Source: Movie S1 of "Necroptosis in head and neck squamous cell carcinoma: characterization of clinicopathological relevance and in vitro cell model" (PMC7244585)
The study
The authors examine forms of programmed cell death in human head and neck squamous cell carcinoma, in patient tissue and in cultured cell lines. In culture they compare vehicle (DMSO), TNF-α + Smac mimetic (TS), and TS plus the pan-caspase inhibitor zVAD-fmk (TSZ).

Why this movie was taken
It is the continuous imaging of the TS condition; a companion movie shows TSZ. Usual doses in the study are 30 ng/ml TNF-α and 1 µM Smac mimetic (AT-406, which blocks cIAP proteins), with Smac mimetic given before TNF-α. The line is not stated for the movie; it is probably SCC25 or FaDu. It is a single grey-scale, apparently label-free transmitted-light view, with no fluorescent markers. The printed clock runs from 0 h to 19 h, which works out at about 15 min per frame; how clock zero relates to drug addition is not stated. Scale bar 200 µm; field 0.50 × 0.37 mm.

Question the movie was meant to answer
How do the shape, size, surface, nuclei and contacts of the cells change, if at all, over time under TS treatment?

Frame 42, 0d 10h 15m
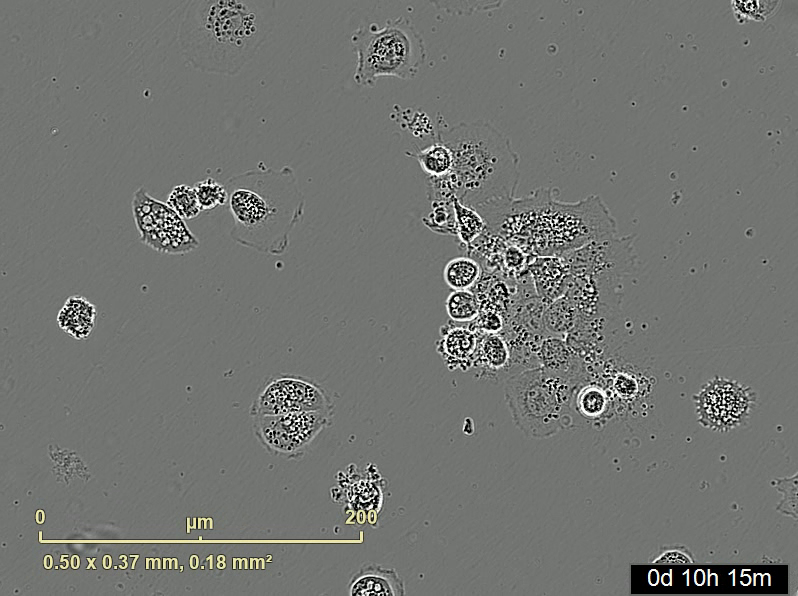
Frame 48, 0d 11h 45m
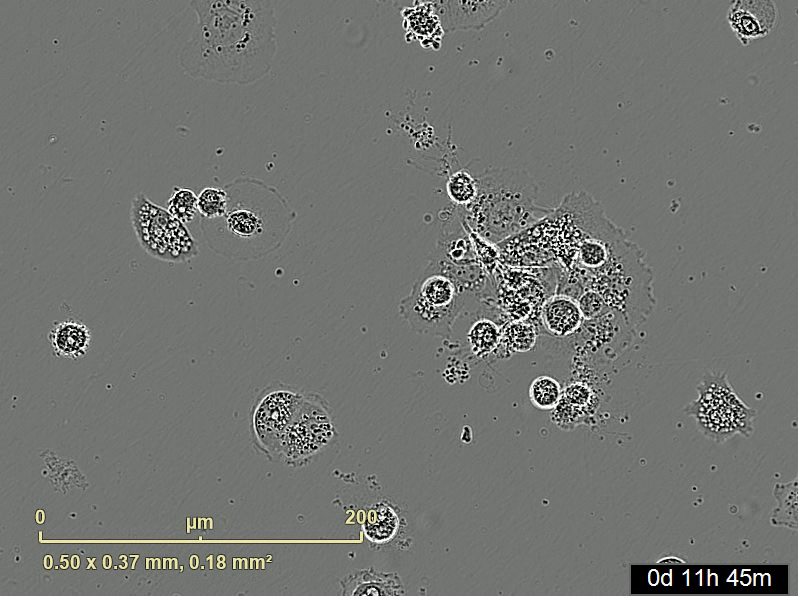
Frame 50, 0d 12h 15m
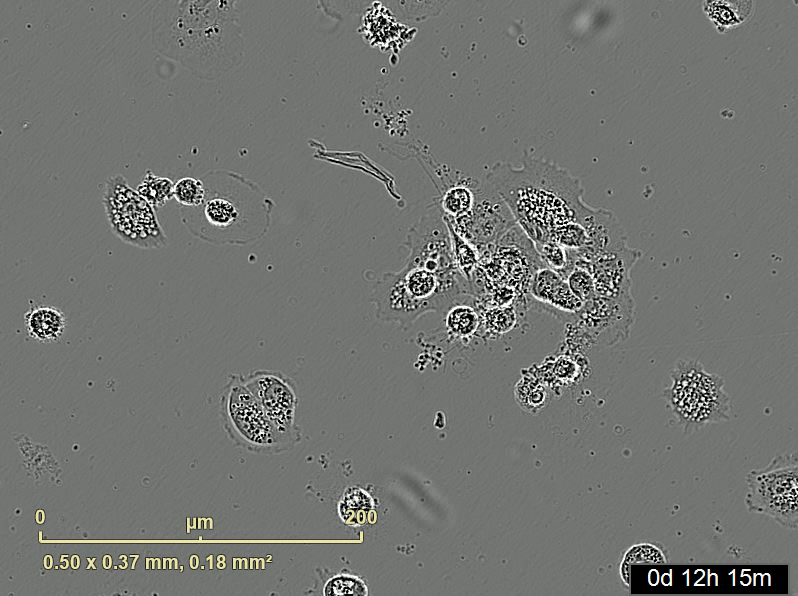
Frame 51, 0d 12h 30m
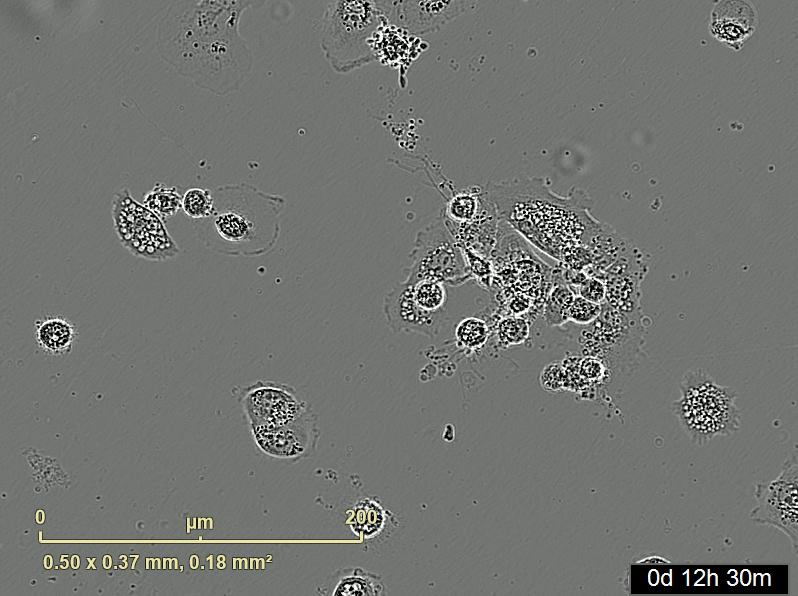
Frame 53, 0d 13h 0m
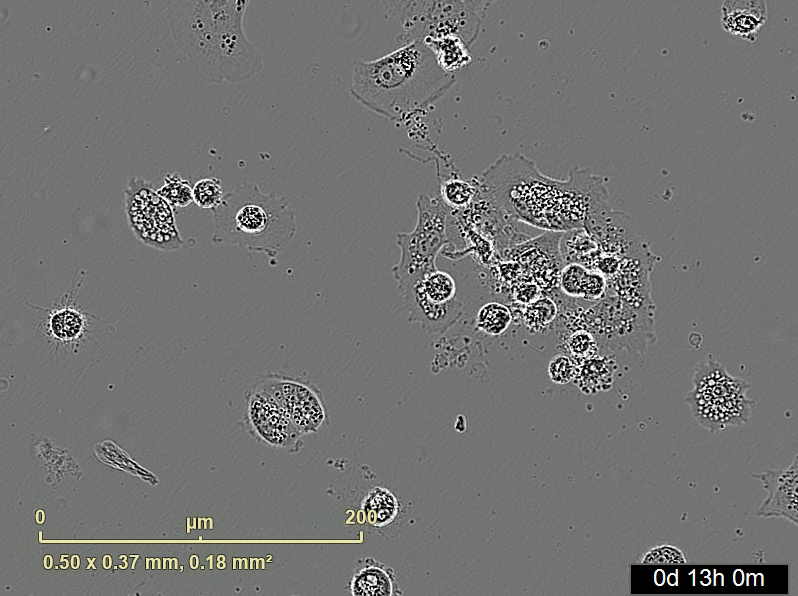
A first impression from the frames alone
One of the most motile cells late in the movie appears to emerge from a cluster of contracted bodies. Frames: compact bodies have sat at the lower right for hours. One appears to send out a tapering process by 15 h 30 min and flatten by about 16 h 15 min. A fan-shaped cell with a nucleus and a roughly 70 µm lamella is there at 16 h 30 min, then crawls up the margin and across the top of the sheet. Inference: if it is one of the long-contracted bodies, deep contraction was followed by strong polarised migration. Known: migration has been described in cells recovering from apoptosis, so this could be more than simple re-attachment. Identity is uncertain because several cells lie together, including a flat spindle cell at the margin.

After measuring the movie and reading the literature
Crawling late cell passed under dying cell bodies
In this one movie, a single fast-crawling cancer cell that seems to rise from a clump of shrunken cells is better explained as an already flat cell that slipped past or under them, because all eight shrunken bodies followed beside its exit are still there afterwards.

Two limits come first. An unbroken lineage of the crawling cell cannot be made, because it is hidden among other cells in frames 62-64, and an automatic body count failed because the detector also fired on vacuoles. The conclusion rests on an unblinded hand census of one event in one movie.

The first reader saw compact bodies at the lower right, a tapering process from one of them, then a fan-shaped cell that crawled away, and suggested recovery from deep contraction followed by migration. The pieces are real; the link is not supported.

The stage jumps by up to about 40 px per frame, so frames were aligned to a fixed debris speck. One compact body, 'g', does extend a process, from at least 16 µm to about 44 µm in frames 62-65, with a thin beaded thread further out in frame 66. The fan cell is about 69 by 42 µm at frame 67 and travels about 205 µm in 2.75 h, 74 µm/h.

Eight of eight labelled bodies near the exit are found again in frame 67, when the fan cell is already outside, though some labels merge or are hidden in frames 65-66. Body 'g' stays compact, blebs by frames 69-71 and is not seen to re-spread. In frame 65, before the fan cell shows at the lower right, its granular body lies some 36 µm to the left of 'g'; it then crosses rightwards. This meets the reader's own refutation condition, a cell hidden beneath or among the bodies.

Its earlier origin is inferred. A flat cell with a broad lamella entered from the top in frames 51-53 and reached the left margin by 58-61, at 78 µm/h. It is the likeliest source, but another hidden flat cell would do. Texture did not help. A body unfolding in the crowded upper-left pile was not seen and cannot be excluded.

The TSZ movie shows no such conversion in sampled frames but is not a vehicle control. The paper uses the movie only for apoptotic morphology; its figures show that many TS-treated SCC25 cells are not dead at 24 h, so motile survivors are unsurprising. Untreated SCC25 cells are reported to migrate fast and persistently. Enhanced migration after caspase survival is published in colorectal cells with lineage tracing; this movie gives no demonstrated instance. What makes the process of 'g', and what drives the fan cell, are untested.

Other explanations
Probabilities for the source of the fan cell; with the immigrant (0.58) they sum to 1.
R1, first reader's: one of the eight tracked bodies, notably 'g' (~0.05). For: process from 'g' just before, same place. Against: 8 of 8 retained; 'g' stays compact and blebs; fan cell already left of 'g' in frame 65. Kept above zero because labels merge in 65-66.
R2: vacuolated marginal spindle cell (~0.02). For: nearby. Against: a cell stays at that margin through 60-66 and a vacuolated one to 77.
R3: another flat cell hidden among the left bodies (~0.28). For: frames 62-64 are obscured. Against: nothing decisive; equally ordinary.
R4: a body from the crowded upper-left pile unfolded (~0.07). For: the pile was not countable by hand or by detector. Against: no unfolding seen.
R5: stage jump or splicing: rejected after registration.
The thin process itself: protrusion of a dying cell, or a tether drawn out as neighbours moved; untested, no marker.

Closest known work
PMC10313691 (opened, passages), nearest to the claim: lineage-traced colorectal cells that survived executioner caspase activation after transient drug migrate more, via cIAP2/NFkB. Same theme; differs because here no tracked body recovers, drug is not reported washed out, and Smac mimetic targets cIAPs.
PMC5402964 (opened, passages), nearest to what is seen: untreated SCC25 on fibronectin show 'fast, individual and directionally persistent migration'. Same line and behaviour; no death stimulus; absolute speed not extracted, so rates are not compared.
PMC4490561 (abstract only): beads-on-a-string protrusions of apoptotic monocytes; resembles the process of 'g' by appearance only.
PMC9166643, PMC12187405 (search openings only): anastasis reviews.
Left as new: nothing established.

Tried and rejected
Automatic ring detector as an independent census: too many false hits on vacuoles and granules, discarded as uninformative. Granule-texture fingerprint: values overlap across cell types, uninformative. Whole-frame cross-correlation: gave jump sizes, replaced by the debris speck for tracking. First impression that 'g' flattened: dropped after the hand census. A search on TNF plus Smac mimetic survivors and migration showed no matching re-spreading result in the titles and openings returned.

